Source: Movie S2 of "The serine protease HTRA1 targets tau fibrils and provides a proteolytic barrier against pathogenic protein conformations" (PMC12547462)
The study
The authors ask how HTRA1, a secreted protease that is also found inside cells, deals with tau fibrils, using purified proteins, mass spectrometry and live imaging of human SH-SY5Y neuroblastoma cells.

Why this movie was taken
It is one of two movies that add the two proteins one after the other, in opposite orders. Here cells were first given conditioned medium containing HTRA1 S328A-mCherry, a proteolytically inactive variant, for 24 h. After washing, DyLight 488-labelled tau seeds (sonicated recombinant fibrils, 300 nM) were added to the medium shortly before imaging. Magenta is HTRA1 (called red in the legend), green is tau, and white marks colocalised particles. Cell outlines are not shown. Single panel, live spinning disk confocal, 40x objective; frames every 5 min for the first 2 h, then every 15 min. The printed clock runs from 0:36:06 to 30:11:10, read as h:min:s; the supplement says 30 min, but the methods say 30 h. Scale bar 5 µm.

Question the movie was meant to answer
What happens over time to the tau and HTRA1 signals in these cells, and do the two share the same locations?

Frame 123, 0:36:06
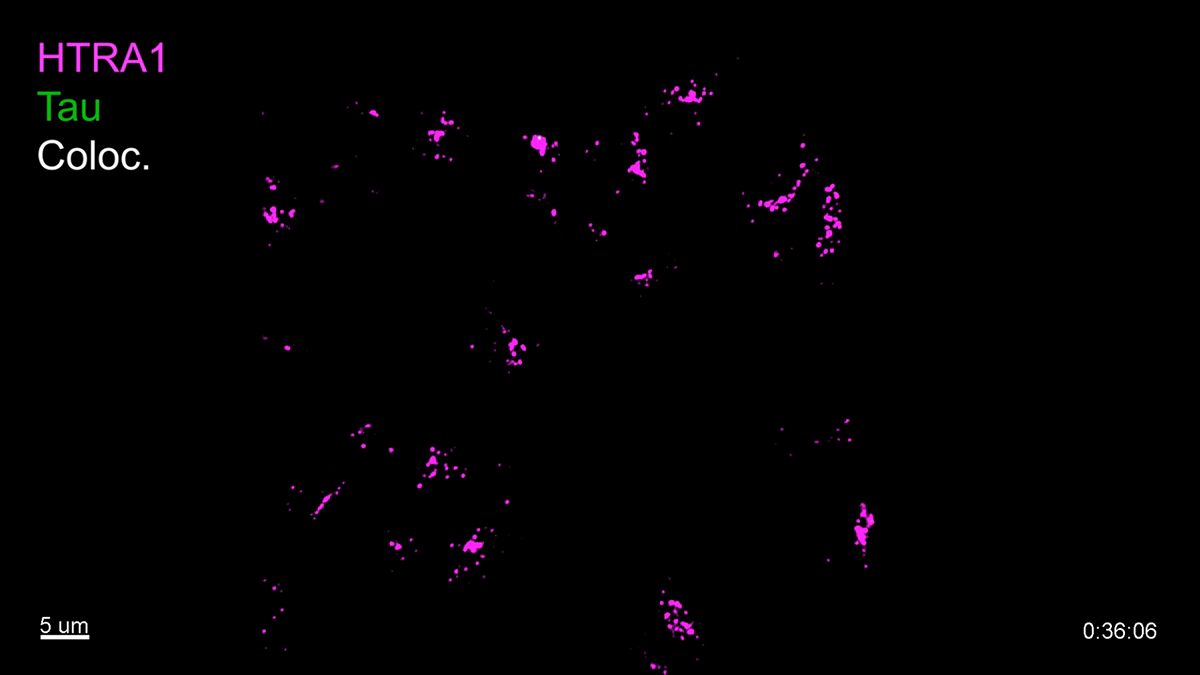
SH-SY5Y neuroblastoma cells have been fed two proteins in sequence, so the movie tests whether tau fibrils arriving second reach compartments already holding HTRA1. HTRA1 is a trimeric secreted serine protease. In S328A the catalytic serine is replaced, so the protein should still be able to bind fibrils but not cut them. Any later loss of tau could therefore not be credited to cutting by this tagged HTRA1. It could still remodel fibrils, since S328A disaggregates preformed alpha-synuclein fibrils without proteolysis (PMC10948756), and the cell's own proteases remain. In other work, tau binds heparan sulfate proteoglycans and LRP1 at the cell surface and enters endolysosome-like puncta in SH-SY5Y cells (PMC8164048), and tau fibrils reach LAMP1 vesicles in neurons (PMC8134070).

At this point the cells appear loaded with HTRA1 and have barely begun to take up tau. HTRA1 sits in discrete puncta gathered into compact groups, some packed into a mass and others strung in a line or arc, with a few scattered outliers. This is what endocytosed cargo collected in late endosomes and lysosomes near the nucleus would look like, with each group probably marking one cell, but neither outlines nor an organelle marker confirm it. The supplement instead calls this HTRA1 cytosolic; puncta alone cannot exclude cytosolic assemblies. No separate tau is visible, and only one tiny colocalised spot lies within a dense HTRA1 cluster. Tau is probably still too dispersed or too dim to register as particles.

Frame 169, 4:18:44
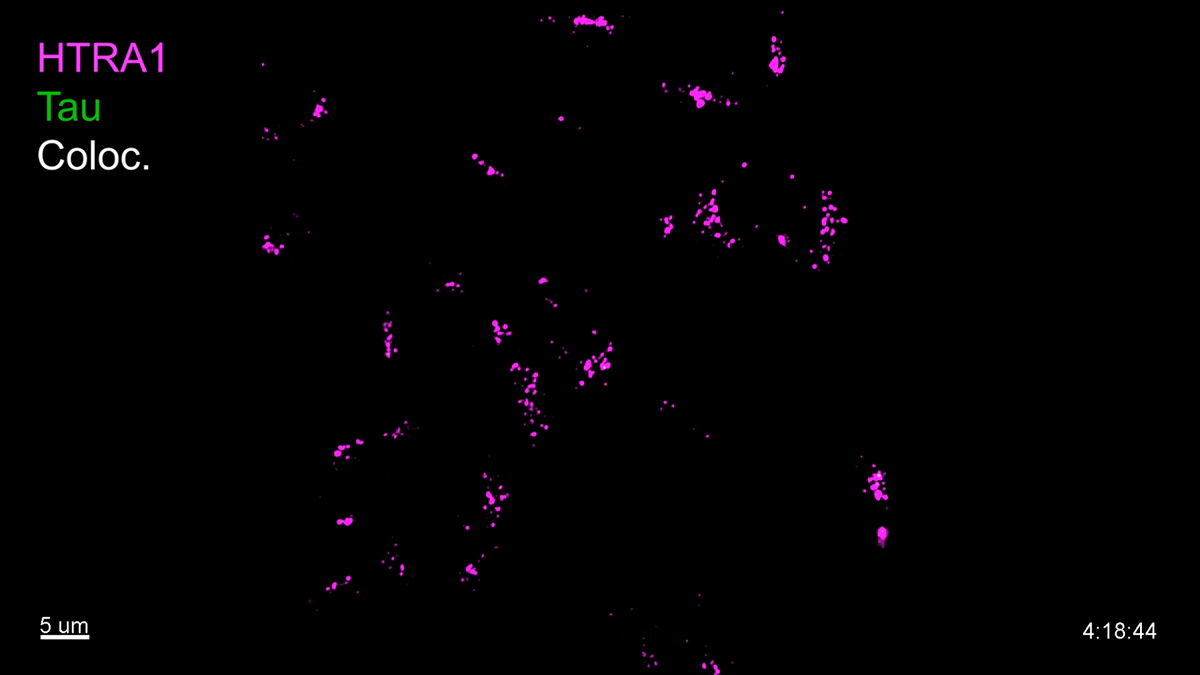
Nearly four hours on, the cells still hold their HTRA1, and tau has not yet accumulated detectably in those compartments. No separate tau particles have appeared and colocalisation stays at barely resolvable specks, so there is no sign yet of bulk delivery. Seeds may still be mostly outside the cells, or spread among endosomes too dim to register.

The HTRA1 stores are long-lived but mobile. Puncta stay discrete and bright without obvious overall loss, although mCherry resists lysosomal proteases, so its persistence does not prove that intact HTRA1 survives. Several groups travel as units, probably as their cells crawl. Others reorganise: toward the upper right, an arc of puncta loosens by about two hours and gathers into a compact column by three, while its neighbour remains an elongated column throughout. Dynein- and kinesin-driven transport along microtubules, combined with changing cell shape, would explain this, which fits endolysosomes in living cells better than protein stuck to the dish.

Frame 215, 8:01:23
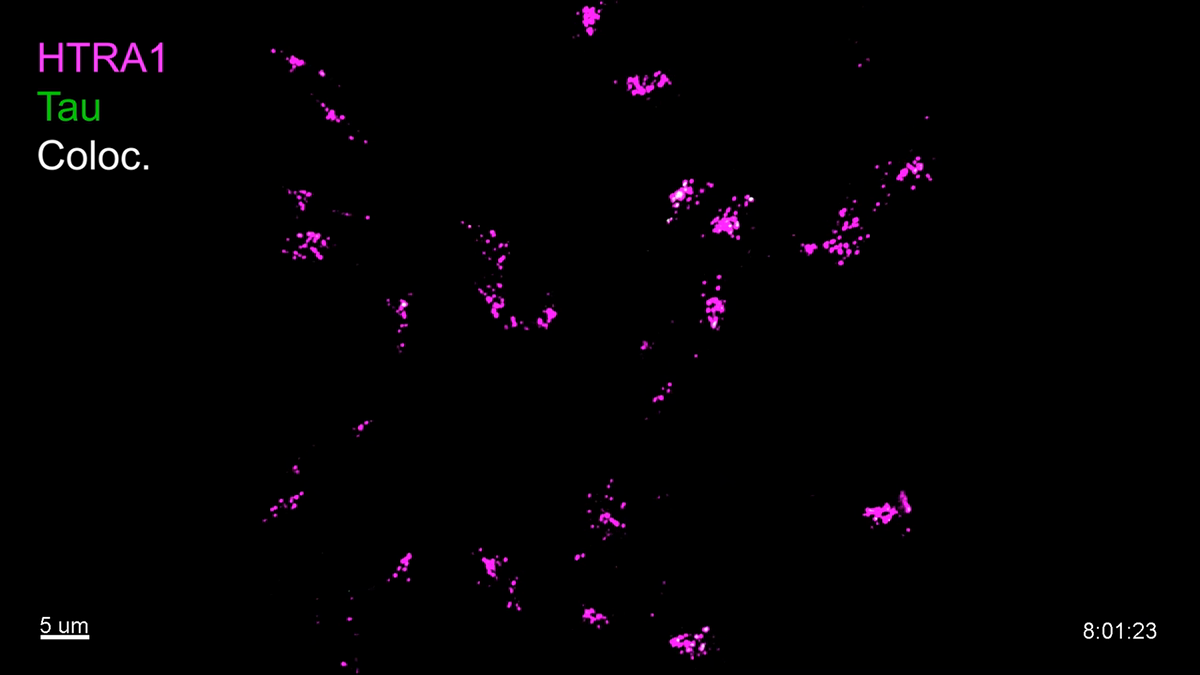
Tau is now accumulating to detectable levels inside some cells, and it appears within the HTRA1 stores they already held. Only faint specks colocalise until about six hours. Distinct colocalised patches then build in two neighbouring HTRA1 clusters and, by about seven hours, in a third below them; all three keep some colocalisation at eight hours. Smaller spots lie in a few other groups, while many have none, so cells differ in uptake or delivery.

No separate tau particles precede these patches. Probably dim tau-carrying endosomes fuse with HTRA1-loaded late endosomes or lysosomes, concentrating the seeds above detection. HTRA1 could bind fibrils there, but shared endocytic routing alone would give the same overlap, which at this resolution does not show binding.

The visible HTRA1 stores expand by about half in area between roughly 5 and 8 h, although no HTRA1 was added during imaging. More cells or organelles entering the focal plane probably explain this and could help reveal tau, but tau signal rises more than tenfold, so most of its appearance needs real accumulation. The third cluster shifts progressively toward the pair while gaining tau, as expected if a crawling cell carries its endolysosomes along.

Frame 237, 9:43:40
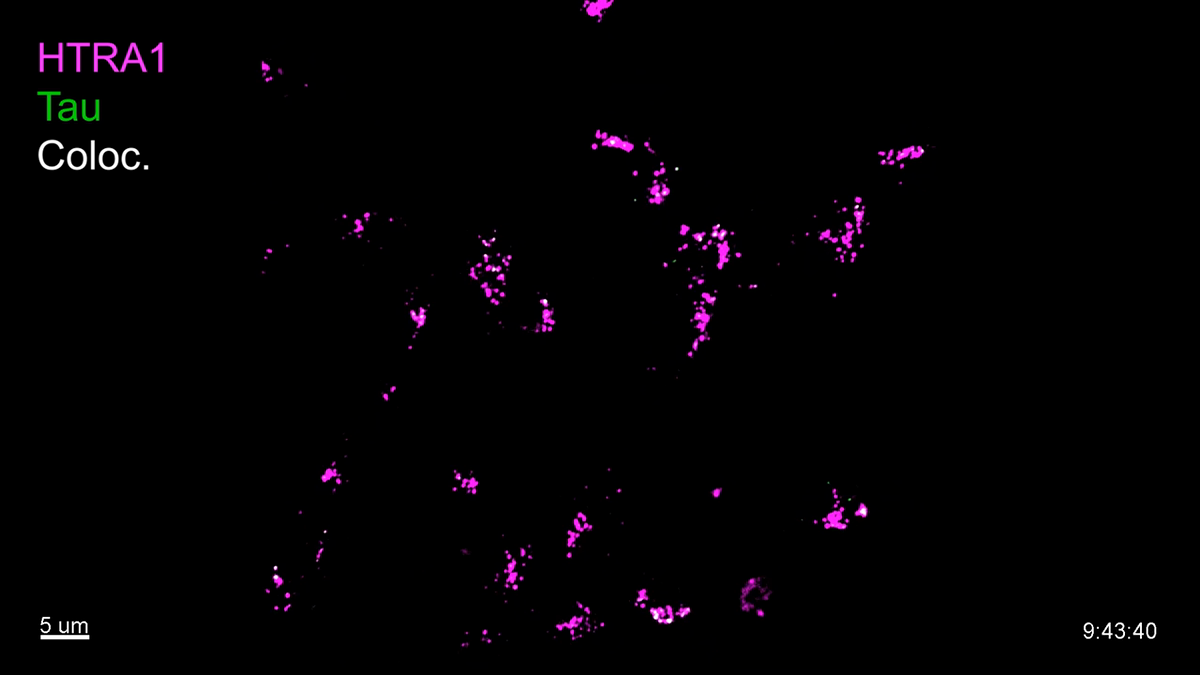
Tau delivery is spreading to HTRA1 stores in more cells, rather than rising steadily in the first recipients. The loose cluster left of centre, formerly part of an arc, now carries several colocalised specks, and the small group beside it has one at its tip. The bottom cell keeps a distinct patch, and the lower-right cell has a bright spot at its edge from about 9:13. Tau outside HTRA1 puncta remains at most isolated specks, which fits continued fusion of dim tau-carrying endosomes with HTRA1-loaded endolysosomes.

Patches in the original pair flicker, dimming at 8:19 and returning by 8:31. Organelles moving through the focal plane or crossing the detection threshold probably explain this better than tau breakdown.

The original pair then breaks up. An upper cluster descends close to it by about 9:13 while the pair's upper-left member strings out; from 9:19 to 9:25 this member most likely regathers above the rest and then follows the upper cluster away, still carrying a few tau specks. The other member and the third cluster stay behind as a column. Two cells meeting and moving off together would explain this, with microtubule transport reshaping the organelles inside each.

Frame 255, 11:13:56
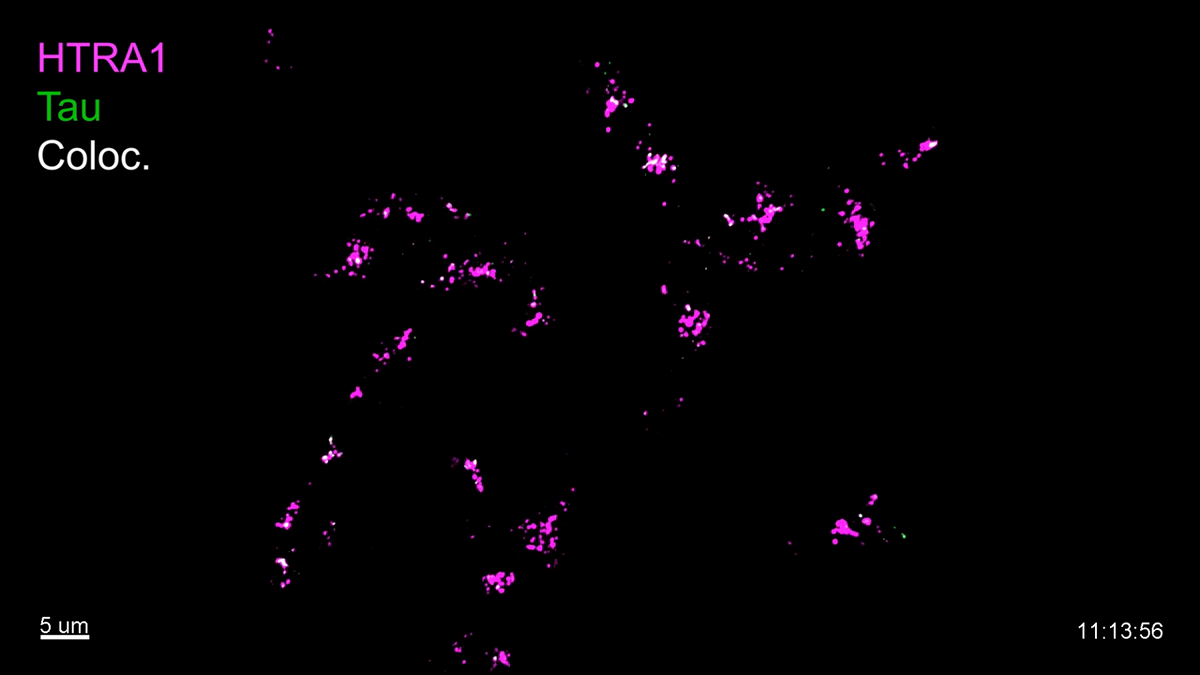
Tau is now reaching HTRA1 stores in more cells, and one of the earliest recipients shows a likely further delivery. At 10:01 a short string of separate tau particles lies just above the lower of the two upper-centre clusters, which most likely is the member of the original pair that moved away. By 10:13 the string has shortened and that cluster carries strong colocalised patches, which persist to 11:13 while a few tau specks remain nearby. So separate tau can precede a patch, here in a store that had already held tau for hours: tau-bearing vesicles probably travelled inward and fused with HTRA1-loaded endolysosomes, though fusion itself is not resolved.

Colocalised spots also appear in the lower-left chain, in the neighbouring upper cluster and at the tip of the far upper-right group. The left-of-centre cluster gains a patch at 10:01 to 10:13, then mostly loses it, so signal in individual cells still fluctuates.

The tau-rich bottom cell stays bright until 10:43 but is gone by 11:13. Its HTRA1 vanishes too, so it probably moved away or left focus rather than clearing tau selectively. HTRA1 persists elsewhere as clusters keep regrouping.

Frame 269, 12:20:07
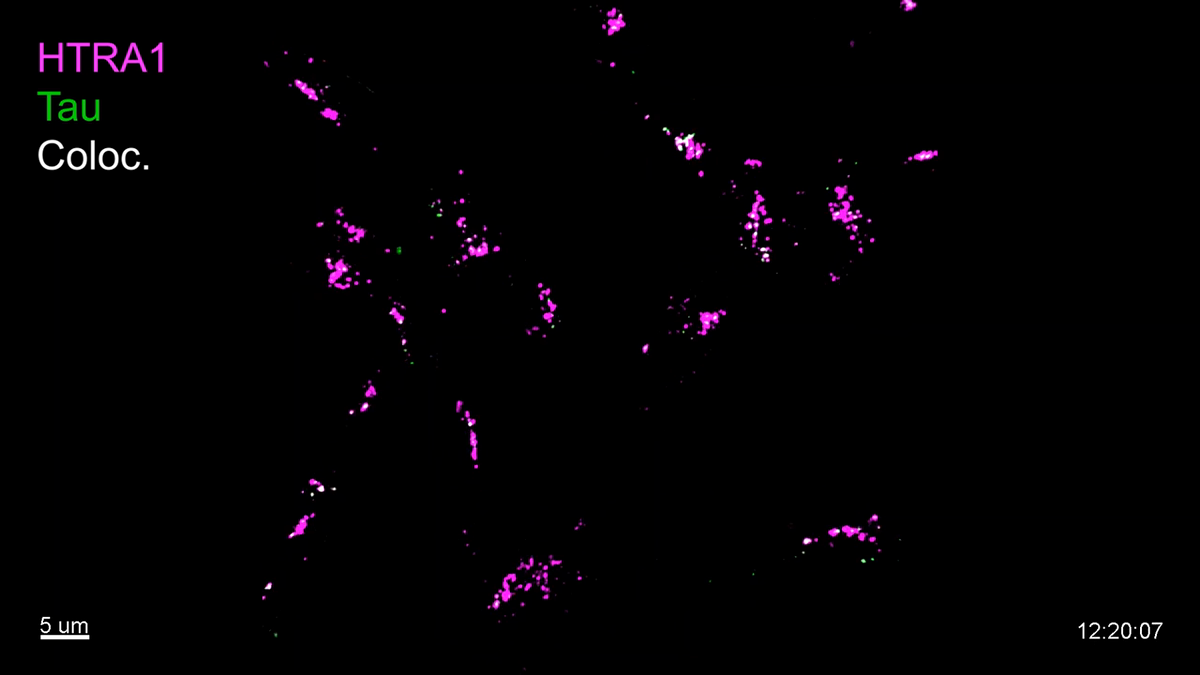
Tau is reaching HTRA1 stores in still more cells, and free-standing tau particles are now seen more often beside them. The middle cell of the left-hand group gains several colocalised specks by 11:38 and keeps some through 12:08. From 11:56, separate tau particles lie on its outer side, and more trail from the HTRA1 string below it. These are probably tau-bearing endosomes that have not yet met an HTRA1-loaded endolysosome, although surface-bound seeds would look the same.

Overlap remains reversible to the eye. The tau-rich upper-centre cluster loses most of its colocalisation at 11:38, then regains it strongly by 11:56, with tau at its edge at 12:20. Recovery without loss of HTRA1 argues for movement through focus or renewed delivery over lasting clearance.

The stores also change shape: the lower-right cluster stretches into a line by 11:56, carrying colocalised spots, probably along an elongating cell or process. The two bottom clusters merge into one loose, HTRA1-rich but tau-poor group, so uptake still differs between cells.

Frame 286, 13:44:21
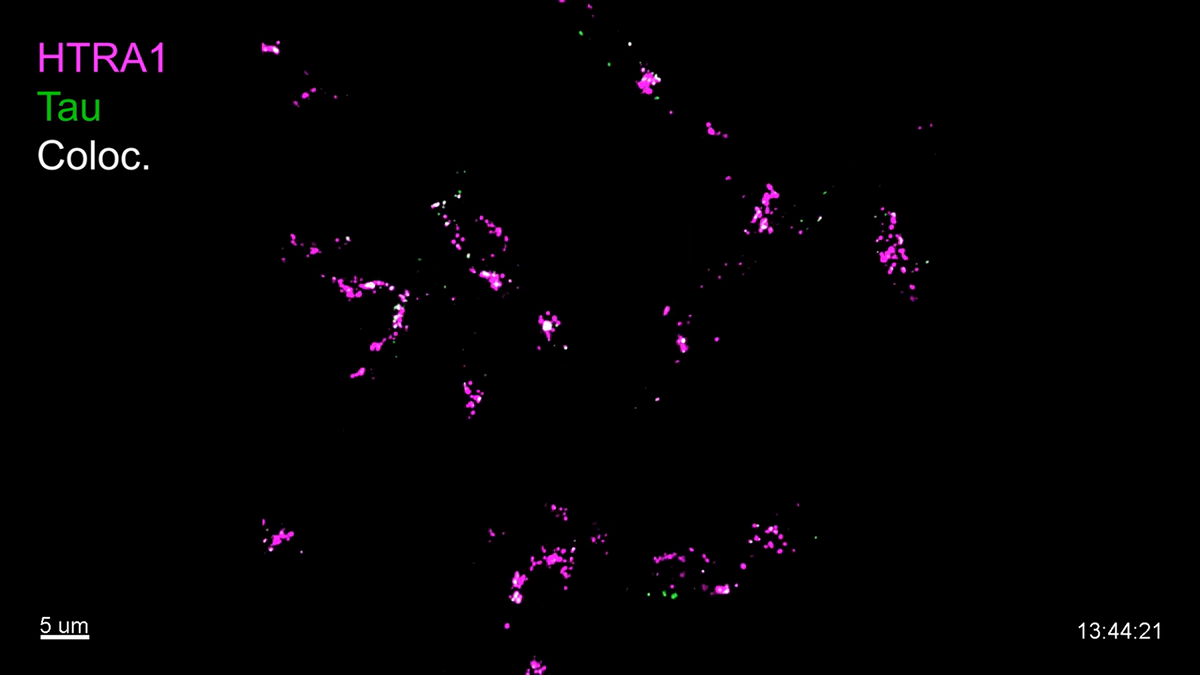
Tau is building up further in HTRA1 stores that already held traces of it, most clearly in the cell just left of centre. Its loose arc of HTRA1 puncta carries scattered tau specks at 12:50, a distinct colocalised patch by 13:14, and by 13:44 a compact cluster around one large patch. Fusion of several tau-carrying endolysosomes, or their tight gathering near the nucleus, would explain this. Left-hand neighbours also gain patches along a newly continuous chain of HTRA1.

The lower-right cell shows the two cargoes converging. A row of separate tau particles trails from its HTRA1 cluster at about 12:50 to 12:56; HTRA1 puncta extend along that line by 13:14, and colocalised spots lie there at 13:26. Several tau particles remain separate at 13:44, so some seeds are still undelivered or surface-bound.

The upper-centre cluster migrates away carrying its tau. The central cluster briefly gains colocalisation, stretches, then thins to a few puncta; it probably dispersed or left focus, though HTRA1 loss cannot be excluded.

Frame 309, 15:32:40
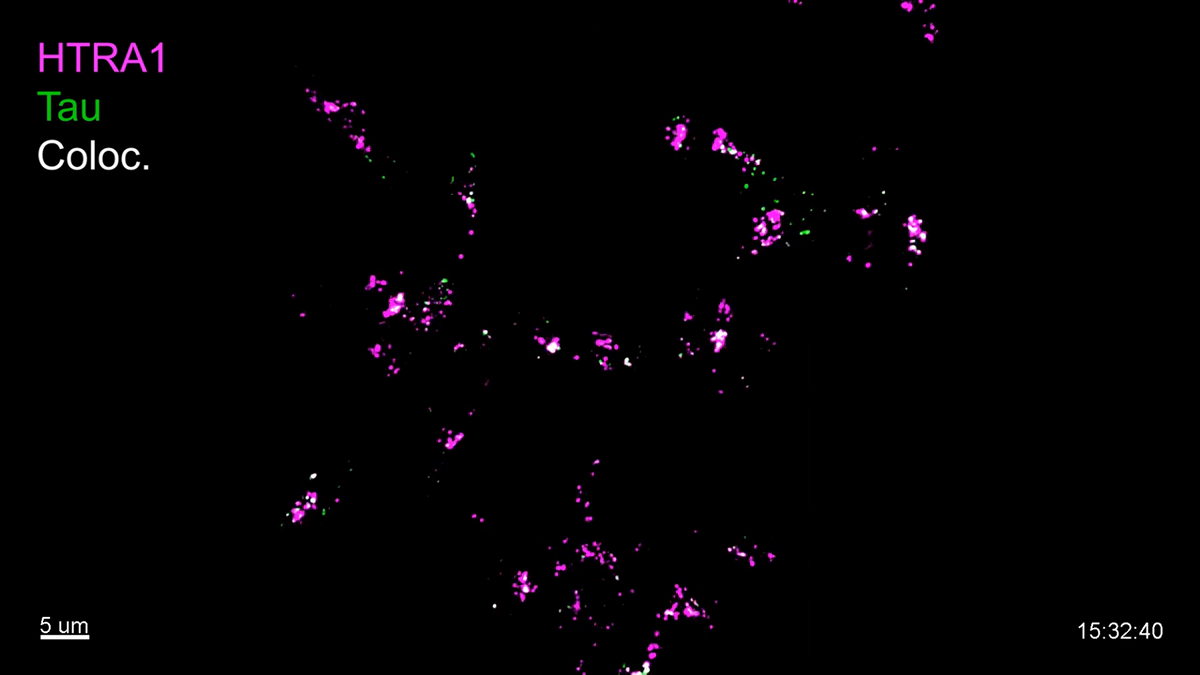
Tau is now associated with HTRA1 stores in most cells, although the amount varies and much HTRA1 still carries none. The cell right of centre, whose stores had thinned, regains dense HTRA1 by 14:32 and a strong colocalised patch by 15:32. This weakens the idea of HTRA1 loss there and favours dispersal or drift out of focus. The lower-left cluster similarly fades, is absent at 14:32 and 14:56, then reappears with tau spots, if it is the same cell.

Delivery continues at the upper right. The migrating cluster stretches toward its neighbour, carries a bright patch at 14:56, and by 15:32 has a tail of colocalised spots, with many separate tau particles between the two. These could be endosomes in cell processes or surface-bound seeds.

The central cell's large patch elongates at 14:02 and is only smaller spots by 14:20. With HTRA1 retained, organelle separation probably explains this, though local tau degradation is possible.

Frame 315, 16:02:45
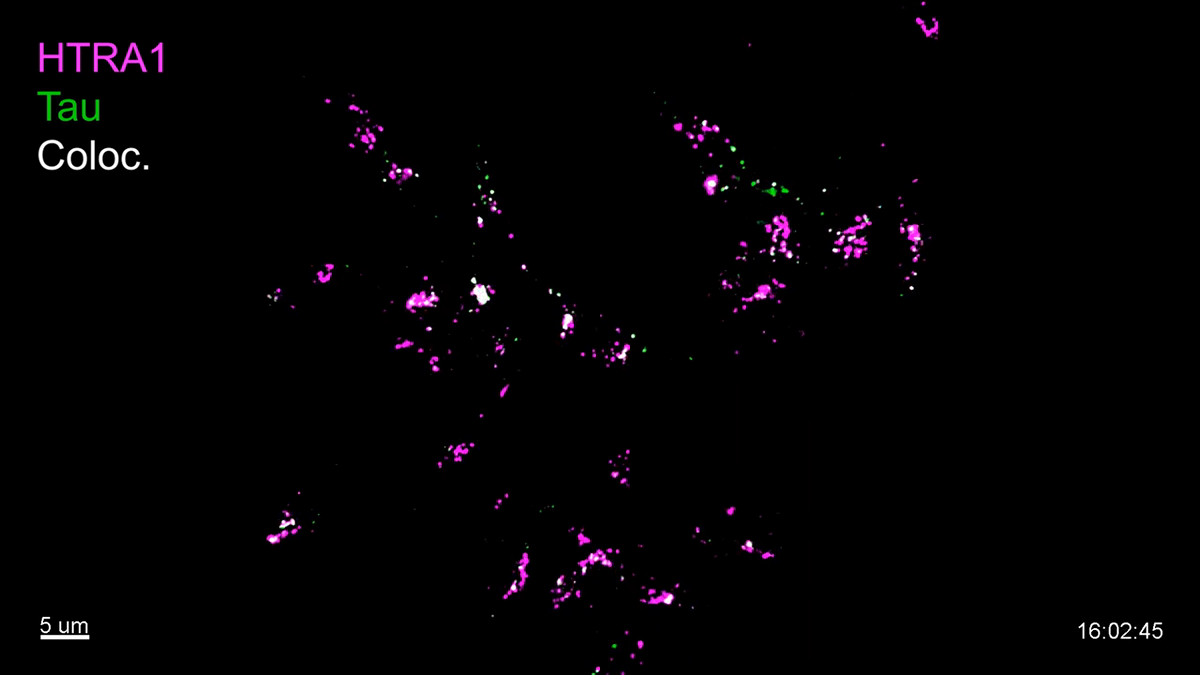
One cell left of centre gathers its scattered cargo into a single tau-rich compartment or tight organelle cluster, the clearest convergence so far. At 15:32 to 15:38 small tau, HTRA1 and colocalised puncta are dispersed beside a denser HTRA1 cluster. They draw together by 15:50 with separate tau still at the rim, form several colocalised patches by 15:56, and become one compact mass at 16:02 with little free tau around it. Dynein-driven inward transport followed by endolysosome clustering or fusion would do this in about 20 minutes. A cell rounding up could also compact its organelles, and fusion itself is not resolved.

Other cells differ. At the upper right, separate tau particles persist between HTRA1 stores, so their delivery remains incomplete. A sparse neighbour there regains dense HTRA1 with colocalised specks, probably by regrouping or returning to focus. The right-of-centre cluster stretches and moves toward this group, losing most of its large colocalised patch while retaining HTRA1; dispersal is likelier than clearance.

